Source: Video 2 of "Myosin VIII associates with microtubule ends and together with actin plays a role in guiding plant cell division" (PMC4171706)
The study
The authors use genetics and live imaging in the moss Physcomitrella patens, and also tobacco BY-2 cells, to ask what class VIII myosins (a family of actin-based motors) and actin do in plant cell division.

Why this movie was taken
It is part of the basic description of the tagged myosin at the cell cortex, away from division. Moss protonemal cells express Myo8A fused to three copies of GFP, in a line lacking all five myosin VIII genes. The grey signal is Myo8A-GFP; actin is not labelled here. Left: control cell. Right: cell in 25 µM latrunculin B (LatB), a drug that depolymerises actin filaments; the methods give 2 h of treatment before imaging. Top row: single frames, no averaging. Bottom row: the same series as a 25-frame rolling average (about 2 s of real time). Imaged by variable angle epifluorescence microscopy (VAEM) at 12.233 frames per second; the printed clock runs from 0 to 27 s. Scale bar 2 µm.

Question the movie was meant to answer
How does cortical Myo8A-GFP signal behave over time in a control cell and in a cell treated with latrunculin B?

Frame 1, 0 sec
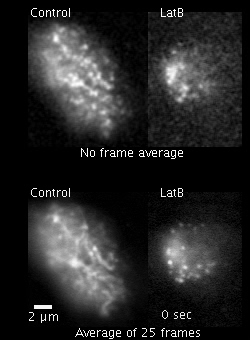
The system is the cortex of moss protonemal cells, the thin cytoplasmic layer under the plasma membrane, which is normally threaded by a fine, constantly remodelling actin network. Myo8A has a motor head that binds actin and hydrolyses ATP, and a tail that probably anchors it to membrane or other cortical partners. Because this line lacks all five native myosin VIII genes, Myo8A-GFP is its only class VIII myosin. Actin is unlabelled, so filaments can only be inferred. Removing them with LatB asks which features of Myo8A depend on actin: its presence at the cortex, its clustering, or its arrangement and movement.

In the control cell, Myo8A is concentrated in many small puncta, some lined up in short rows. Over about 2 s of averaging, these resolve into thin, wavy, branching lines, as expected if Myo8A moves along, or repeatedly binds, linear tracks, probably cortical actin. In the LatB cell, Myo8A still forms cortical puncta, but the average keeps them as separate round spots without lines. Clustering at the cortex therefore seems to survive actin loss, while linear organisation does not. The stillness of those spots, and whether control puncta travel or just exchange, must be judged from later frames.

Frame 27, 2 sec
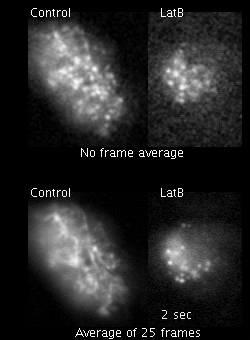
Within about 2 s, Myo8A in the control cell redistributes along a cortical network that itself changes more slowly. Individual puncta rearrange within a fraction of a second and sometimes line up as short rods, yet the averages, which now share no raw frames with those at 0 s, still show several of the same paths, including the hooked line at the lower tip. Other paths change: a line near the upper end becomes more continuous, and one on the flank now curves into a loop. This fits motors moving on, or rapidly binding and leaving, actin tracks that are themselves being remodelled, though single puncta cannot be followed well enough to choose between these.

In the LatB cell, many averaged spots keep their positions, while a few near the upper edge fade. Single frames fluctuate here too, partly from noise. Some Myo8A is therefore probably held at membrane or cortical sites that do not need intact actin. Persistence over 2 s does not by itself show that Myo8A has been immobilised, because control paths also last this long and averaging favours whatever stays put.

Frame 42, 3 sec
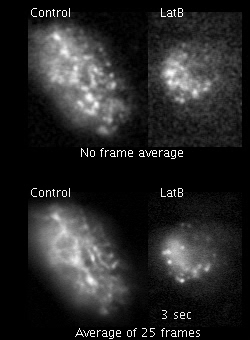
Myo8A in the control cell keeps reshuffling along a network that is partly stable and partly being rebuilt. Its puncta form short rods and rows that dissolve again within a few tenths of a second. In the average, the paired strands on the flank persist, while the loop beside them opens into a hook. A ring-like path becomes clearer in the middle of the cell, a bright accumulation builds toward the lower end, and the hooked line at the tip weakens. Arabidopsis myosin VIII is a slow motor in vitro. If Myo8A is similar, walking alone would hardly explain such fast rearrangement, so binding and release, or tracks that themselves move, probably contribute.

In the LatB cell, several spots along the lower edge stay in place and are recognisable even in the single frame. The two averages share nearly half their raw frames, which favours apparent persistence, but these positions still support anchoring independent of intact actin.

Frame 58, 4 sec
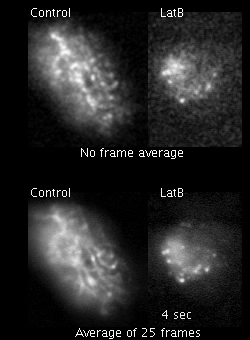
Myo8A in the control cell keeps spreading along curved cortical paths, and these lines are not produced by averaging alone. Partway through this interval, many Myo8A puncta on the flank briefly form one continuous hooked arc in raw single frames, then break up into separate spots. The average now curls that hook into a nearly closed loop. A bending or newly assembled actin filament occupied along its length would explain this, though actin is not seen. Toward the lower end, the bright accumulation flares, is joined to mid-cell by a continuous Myo8A line for about 0.2 s, and then gives way to a row of puncta, so it probably sits on a track rather than standing alone. A small change in depth could also dim it. The ring-like path in the middle becomes less distinct.

In the LatB cell, the peripheral spots stay put. The lowest one is recognisable in several raw frames, so its persistence does not rest on shared averaging. Two faint spots at the upper edge blur into one short streak, and spots along the lower edge fall into a loose row late in the interval. Neither extends or branches as control lines do, so the case for actin-independent anchoring holds, but short alignments are not unique to the control.

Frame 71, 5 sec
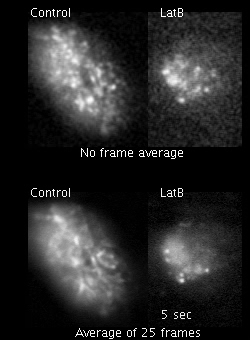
In the control cell, Myo8A keeps changing places within a network whose shape alters more gradually. On the flank, the averaged loop closes into a narrower ring, while the raw puncta along it regroup repeatedly: a short curved row appears, then one bright rod on its outer side, which shrinks to a spot over a few tenths of a second. This would fit brief, uneven occupancy of a curved actin track. Toward the lower end, an elongated Myo8A accumulation gives way to two neighbouring patches, and the average there becomes branched. Myo8A has probably spread onto crossing or adjacent filaments, though fresh binding could look the same.

In the LatB cell, the lowest spot and one farther along the lower edge hold position through most raw frames. Between them, Myo8A spots line up early in the interval into short bars about 1 µm long, which come and go between single frames. Crowded neighbouring sites could produce these, as could short actin remnants. Other averaged spots, on both sides, fade without visibly travelling, and one beside the lowest becomes clearer. Anchoring therefore seems to restrict movement without being permanent: Myo8A may still detach and rebind, although small focus changes could contribute.

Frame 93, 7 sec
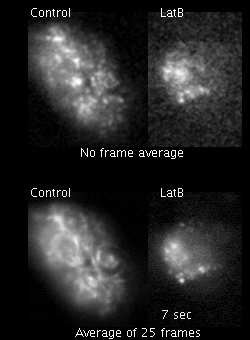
In the control cell, Myo8A repeatedly reoccupies the same curved cortical path. On the flank, its raw puncta form a ring, break into short, roughly parallel rods, then form a ring again about a second later, so the averaged loop reflects real, recurring occupancy. By 7 s that loop is less evenly outlined, with a bright spot on its outer side and a darker gap beneath it. In the middle, the ring-like path that had faded returns and joins a line running toward the upper end. Reuse suggests a lasting actin loop, or filaments that keep forming around an unlabelled organelle; the movie cannot separate these.

In the LatB cell, the lowest Myo8A spot persists in averages that share few raw frames. Along the lower edge, the outermost spot dims while one just inward brightens, and a compact focus brightens within the inner haze. Partway through, lower-edge spots merge in raw frames into a short bar, at most about 1.5 µm long, which reappears several times within about half a second. This is probably exchange between crowded neighbouring sites, though residual actin cannot be excluded. It stays local, and no branching network forms.

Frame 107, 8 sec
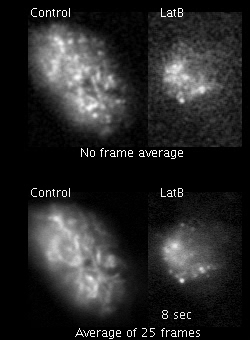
In the control cell, Myo8A briefly occupies straight tracks as well as curved ones. Midway through the interval, a thin Myo8A line projects from the flank toward the upper end in one raw frame, then is gone about 0.2 s later. By 8 s, another straight line runs from the flank toward the lower end. Each is caught within a single exposure of at most about 80 ms, so a slow motor walking its length is unlikely. Many Myo8A molecules probably sit along one actin filament at once, and the line disappears when they unbind or the filament moves, breaks or leaves focus. The averaged flank loop meanwhile collapses toward a compact patch beside a short rod, and the middle ring loses definition, so even recurrent paths are remodelled within seconds.

In the LatB cell, the lowest spot and one farther along the lower edge remain in place, recognisable in most raw frames. Some weaker spots on the opposite side blur, but no comparable line appears, which again fits anchored Myo8A without tracks.

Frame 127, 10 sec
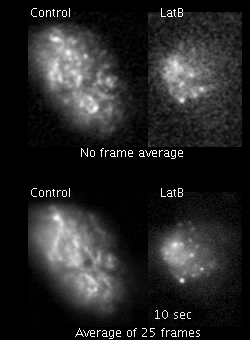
In the control cell, Myo8A forms curved arrangements at more than one cortical site, so the earlier flank loop was not unique. Toward the lower end, raw puncta that were scattered or clumped for most of the interval draw into a small ring by 10 s, first as a few puncta, then a U-shaped arc, then a nearly closed outline over three consecutive frames. Stepwise filling makes chance alignment less likely. Myo8A may be filling a short-lived actin loop or outlining an unlabelled organelle. Meanwhile the average resolves a longer strand from the bright focus at the upper end toward the middle, and a diagonal line beside the flank becomes clearer, consistent with gradual reorganisation of the underlying tracks.

In the LatB cell, the lowest Myo8A spot stays put, while a few spots emerge in the interior and sharpen where they first appear; one is visible even in the raw frame at 10 s. The focus within the inner haze also holds its place. This favours local recruitment to cortical sites over delivery along tracks, although a slight change in focus could reveal spots already there. The spots remain separate, without linear paths.

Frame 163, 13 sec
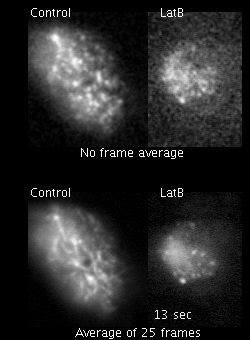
In the control cell, Myo8A changes partners and positions much faster than its underlying network rearranges. The small ring near the lower end is lost within about a quarter of a second. About half a second after it closed, puncta at the same site regroup for two or three frames into a longer, narrow loop, then into clumps, diagonal rows and, briefly, one straight rod, before Myo8A scatters by 13 s. The site is thus revisited, but with a changed outline, which fits transient occupancy of shifting tracks better than steady outlining of a fixed organelle. From the bright upper focus, Myo8A fills a curved strand in several raw frames around 11-12 s, so the averaged strand there is a real path. The averages at 10 and 13 s share no raw frames, yet both show that focus and a dark gap between mid-cell strands. The strand now runs more directly into the middle, and lines toward the lower end form a clearer branched mesh, probably because actin tracks have shifted or been replaced.

In the LatB cell, the lowest Myo8A spot holds its place in the raw frames. A spot within the hazier region fades, while several on the opposite side become clearer, suggesting local turnover or a slight focus change. No connecting lines form between them.

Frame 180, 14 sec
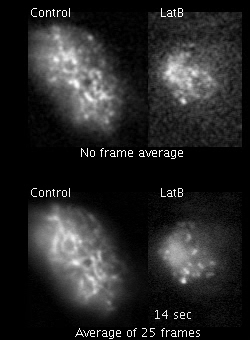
In the control cell, Myo8A keeps turning over around two mid-cell sites that outlast the individual puncta. Toward the upper end, the averaged ring becomes better outlined, and by 14 s raw puncta also surround its darker centre. Closer to the lower end, the persistent dark gap is bordered by puncta in the raw frame. An unlabelled organelle pressed against the cortex could exclude Myo8A there, with actin curving around it, but a gap in the actin mesh would look similar. Elsewhere tracks change: the upper focus briefly extends as a raw rod and then breaks up, while a bright lower clump gives way to a short curved rod, probably as Myo8A redistributes along a filament.

In the LatB cell, the lowest Myo8A spot stays recognisable throughout. Averaged spots appear beside it and near the upper edge, where some briefly form a small arc. Several spots also lengthen slightly, so they are not perfectly still; local jitter, exchange between neighbouring sites or slight drift could explain this. No extended network forms.

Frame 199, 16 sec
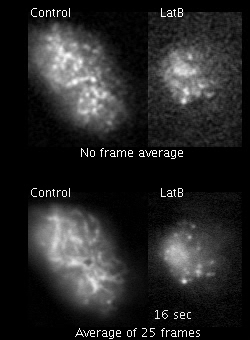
In the control cell, Myo8A shifts from ring-like to more linear paths, probably because the underlying actin is rearranging. The averaged ring toward the upper end opens into separate strands by 16 s, although Myo8A outlines it almost completely in about three consecutive raw frames at 15 s, so the site is still visited as it loses its steady shape. The mid-cell dark gap persists in the average and now lies where several lines converge. At 16 s a row of Myo8A puncta spans the middle of the cell, reaching the gap's edge; it was absent a few tenths of a second earlier, which again suggests simultaneous occupancy of one track. Toward the lower end, strands fan out from a thicker trunk, as branching or bundled actin might.

In the LatB cell, the lowest Myo8A spot persists but is not strictly still: it has shifted about 0.2 µm since 13 s, and a second spot flickers beside it. Exchange between two close sites, slow movement of its anchor or slight drift could explain this. The small arc near the upper edge resolves into separate spots, so it was probably not a track. An interior spot fades while one along the lower edge strengthens, consistent with local exchange or slight focus change.

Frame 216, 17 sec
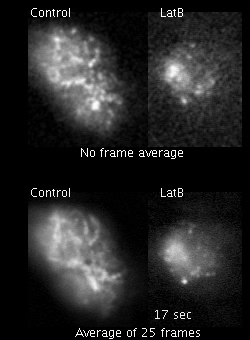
In the control cell, Myo8A returns to one mid-cell track and gathers along another toward the lower end. The raw row spanning the middle at 16 s breaks into puncta within a few tenths of a second. A similar row re-forms over the last half second or so, and part of the same line remains in the raw signal between the two bursts. This suggests that the track outlasts each burst of Myo8A occupancy. Toward the lower end, Myo8A fills a branched, rod-like path for about 0.4 s, then redistributes into short rods and clumps, and finally a compact bright patch. The averaged fan becomes a thick short rod with a side strand, perhaps because filaments bundled or more Myo8A bound there.

In the LatB cell, the lowest Myo8A spot persists but has crept a little farther, about 0.3 µm in all since 13 s, while several interior and upper-edge spots fade. The inner haze condenses into a brighter patch, possibly out-of-focus cytoplasmic signal or a slight depth change. Spots along the lower edge now lie in a loose row but remain separate, so this is weak evidence for a track.

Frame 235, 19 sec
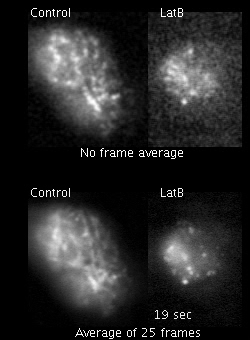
In the control cell, Myo8A repeatedly empties and refills one track toward the lower end. The compact patch there lengthens into a rod for about 0.3 s and joins an oblique mid-cell line, so that an almost continuous Myo8A path briefly runs from mid-cell to the lower end. It then breaks into puncta and clumps. Over the last third of a second the same path brightens again, and by 19 s it is a straight rod in a raw frame. It lies close to the line that Myo8A filled about 2.5 s earlier. A lasting actin filament or bundle, filled intermittently, would explain this better than a moving Myo8A aggregate. The network still changes around it: the curved flank strands in the average give way to straighter, roughly parallel lines running lengthwise, probably through actin sliding, straightening or replacement. The mid-cell dark gap persists.

In the LatB cell, the lowest Myo8A spot does not move measurably over this interval, while spots sharpen in place just above it, in the interior and at the upper edge. The loose row along the lower edge becomes unevenly spaced spots, weakening the case for a track. Local recruitment or a slight focus change could reveal them.

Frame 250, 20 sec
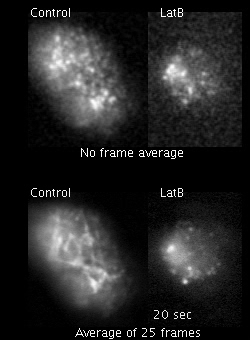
In the control cell, Myo8A gives up the straight rod toward the lower end while staying concentrated around it. The rod shortens within a few tenths of a second and breaks into puncta, which gather into a clump by 20 s. Raw frames in this interval show scattered puncta and few continuous lines, so little of the network is filled at any one instant. The average at 20 s is already a mesh, with an oblique line crossing mid-cell to a triangular junction toward the lower end and a ring-like path toward the upper end. Because each average runs forward over about 2 s, that mesh cannot be read as the sum of these scattered puncta. The parallel flank lines converge on a node, as if filaments shifted or crossed.

In the LatB cell, the lowest Myo8A spot shifts by no more than about 0.1 µm and an interior spot fades. A focus brightens within the inner haze and keeps its place in the averages, so it is probably a locally held cluster. A broad band beside it appears in raw frames and then breaks up; the average shows no matching line, so moving signal beneath the cortex is likelier than a track.

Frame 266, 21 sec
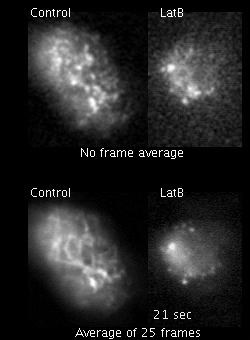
In the control cell, Myo8A returns to the ring-like path toward the upper end while leaving part of the junction near the lower end. About halfway through, raw puncta outline the ring in four consecutive frames, and at the same time outline a smaller loop at the junction. The average at 21 s, which contains none of those frames, still defines the upper ring, so it reflects real, recurrent occupancy. The triangular junction partly collapses: its Myo8A scatters, regroups and ends as a short rod, while the oblique mid-cell line persists. One side of the junction has probably lost Myo8A or its actin track, although the averages share about a third of their raw frames.

In the LatB cell, the lowest Myo8A spot stays fixed in the raw frames. Just above it, a tiny ring appears and vanishes within about 0.2 s, a caution that single-frame rings can arise by chance without an actin track. The inner focus stays nearly in place through most raw frames, which supports a locally held cluster. The interior spot fades, and no network forms.

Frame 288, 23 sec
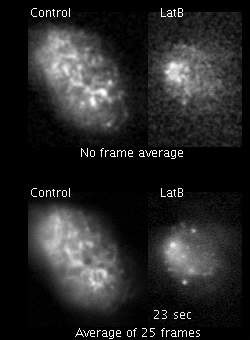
In the control cell, Myo8A tracks near the lower end change from straight and branched to curved, probably as actin filaments bend, slide or are replaced. Early in the interval, Myo8A fills an oblique path from mid-cell toward the flank, with a closed triangle beside it. The path lengthens into a zigzag reaching farther out and stays largely filled for about 0.6 s, although puncta along it change from frame to frame. This is long for a single burst, and suggests that the track holds while Myo8A exchanges on it. The path then breaks into clumps, and a hooked arc forms that lasts over the final few tenths of a second and is joined to mid-cell by 23 s. The average turns the former junction into a small ring, while the oblique line shortens and the ring toward the upper end opens into fragments. The mid-cell dark gap persists.

In the LatB cell, the lowest Myo8A spot and one at the upper edge hold position in the average, although the lowest dims in late raw frames. The lower-edge clump disperses quickly, while a small interior spot sharpens. Raw signal around the inner focus broadens, yet its averaged core stays compact, supporting a held cluster within mobile or deeper signal. No lines form.

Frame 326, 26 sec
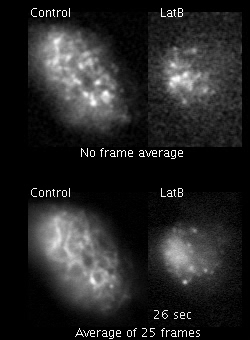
In the control cell, Myo8A repeatedly outlines the same small ring near the lower end. The hooked arc breaks up within a few tenths of a second. Raw puncta then trace the ring in many frames over about the next second, sometimes as a partial square. They scatter, close into a ring again roughly a second later, and end as compact clumps by 26 s. The averaged ring is therefore backed by single frames, and it persists and opens more clearly, although the averages at 23 and 26 s share no raw frames. The mid-cell dark gap also remains, and a long, wavy strand sharpens toward the upper end. Myo8A probably keeps revisiting actin around these openings while neighbouring filaments are rearranged; unlabelled organelles could also shape them.

In the LatB cell, the lowest Myo8A spot and one at the upper edge stay fixed, this time across independent averages. A second bright patch appears below the inner focus around 24-25 s. Both then fade into diffuse haze, so these clusters were held only for seconds, or left focus. Spots along the lower edge sharpen in place but stay separate, again supporting actin-independent anchoring without a linear network.

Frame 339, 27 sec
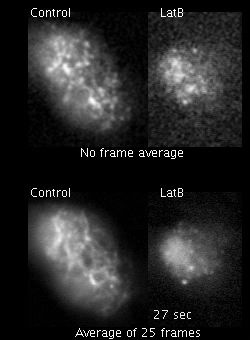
In the control cell, Myo8A fills the small lower ring piece by piece, which supports recurrent occupancy of a real path. Raw clumps give way to a U-shaped arc on its lower side, then a nearly closed ring, and within about 0.2 s a short oblique rod. The average keeps part of the ring but opens it, while a strand toward the upper end sharpens. Actin there is probably still being remodelled. A faint Myo8A ring also appears beside the rod at 27 s, possibly around an unlabelled organelle, but only in one frame.

In the LatB cell, the lowest Myo8A spot stays fixed and an interior spot strengthens. Lower-edge spots fade, as does the upper-edge spot in the average, though it is still visible in the final raw frame. Over the movie, Myo8A clusters persist at the cortex after LatB, some for many seconds, but form no lasting linear network. Actin therefore probably organises and redistributes Myo8A more than it holds it at the cortex.

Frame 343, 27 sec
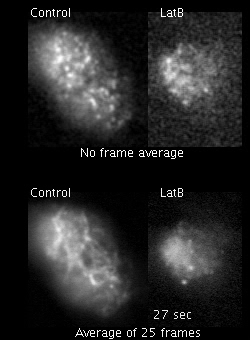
In the control cell, Myo8A refills and partly leaves the small lower ring within about a third of a second, far faster than the averaged path changes. The oblique raw rod stays as one side of the ring while puncta fill in the rest. The ring is nearly closed for two consecutive raw frames, then breaks into an arc, separate puncta and a shortened rod. This fits rapid binding and release along a curved actin track, though filament movement could contribute. The averages share most raw frames, so their near-identity adds little. The faint ring beside the rod is gone in the next raw frame, weakening my suggestion that it outlined an organelle.

In the LatB cell, the lowest Myo8A spot holds position in every raw frame. The interior spot just above it stays bright briefly and then dims, and the upper-edge spot is lost, probably through local unbinding, noise or slight focus change. No ring or line forms.

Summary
Myo8A is an actin-based motor that also clusters at the cell cortex. In the control cell, its puncta rearranged within tenths of a second, while the averages showed a wavy, branched network changing over seconds. Myo8A briefly filled whole paths in raw frames: a hooked arc (3-4 s), straight lines (7-8 s), a mid-cell row (16-17 s), rings toward the upper end (15 and 21 s), a zigzag path (22 s, about 0.6 s), and a small ring near the lower end (23-27 s). A rod there filled, emptied and refilled between 16 and 19 s. Myo8A probably binds, leaves and perhaps moves along cortical actin that is itself being remodelled.

In the LatB cell, Myo8A stayed in separate cortical spots, which appeared and faded mostly in place. The lowest spot was steady until about 13 s, crept roughly 0.4 µm by 20 s, then steadied again. Clustering thus appears to tolerate actin loss better than linear organisation does. Headless Arabidopsis myosin VIII tails likewise form plasma-membrane clusters with very little lateral movement (PMC8750215).

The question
The movie answers this clearly for these two cells, but only partly for mechanism. Control Myo8A-GFP traces a remodelling network, and its raw pattern loses similarity quickly over the first 0.4 s. After LatB, that fast loss is smaller and Myo8A remains as puncta with no lasting network, although spots sometimes line up as bars of about 1-1.5 µm (4-7 s). Beyond 2 s the two averaged patterns change at similar rates, so LatB removes the tracks and much of the measurable fast reshuffling, not all turnover. Motion faster than one exposure would look like noise. Each average covers the following 25 frames or so, so early and late averages are independent. Actin is unlabelled here, but in the study's two-colour movie averaged Myo8A coincides with actin bundles that barely change while Myo8A reshuffles. The movie cannot separate walking from binding and release, or show how typical these cells are.

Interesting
1. A mid-cell dark gap lasts the whole movie, moving no more than about 0.3 µm while strands around it change. A small organelle may exclude Myo8A, or the actin mesh may be open there. The persistence is fairly certain, the cause is not. Imaging Myo8A with actin and organelle markers would test this.

2. Control Myo8A fills rods and rings within tenths of a second, then revisits them. Collective binding seems likelier than long walks, with moderate confidence. Faster single-molecule imaging, alongside labelled actin and motor-dead Myo8A, could separate binding, walking and filament movement.

3. LatB spots differ in lifetime: the lowest lasts throughout, while an inner focus shows at about 7-12 s, fades, returns nearby at about 19 s and is lost by 26 s. Anchoring sites may differ in stability or be reused, but drift, focus and residual actin are alternatives, so confidence is low. Photobleaching recovery, tail-only Myo8A, and membrane and actin markers could test this.

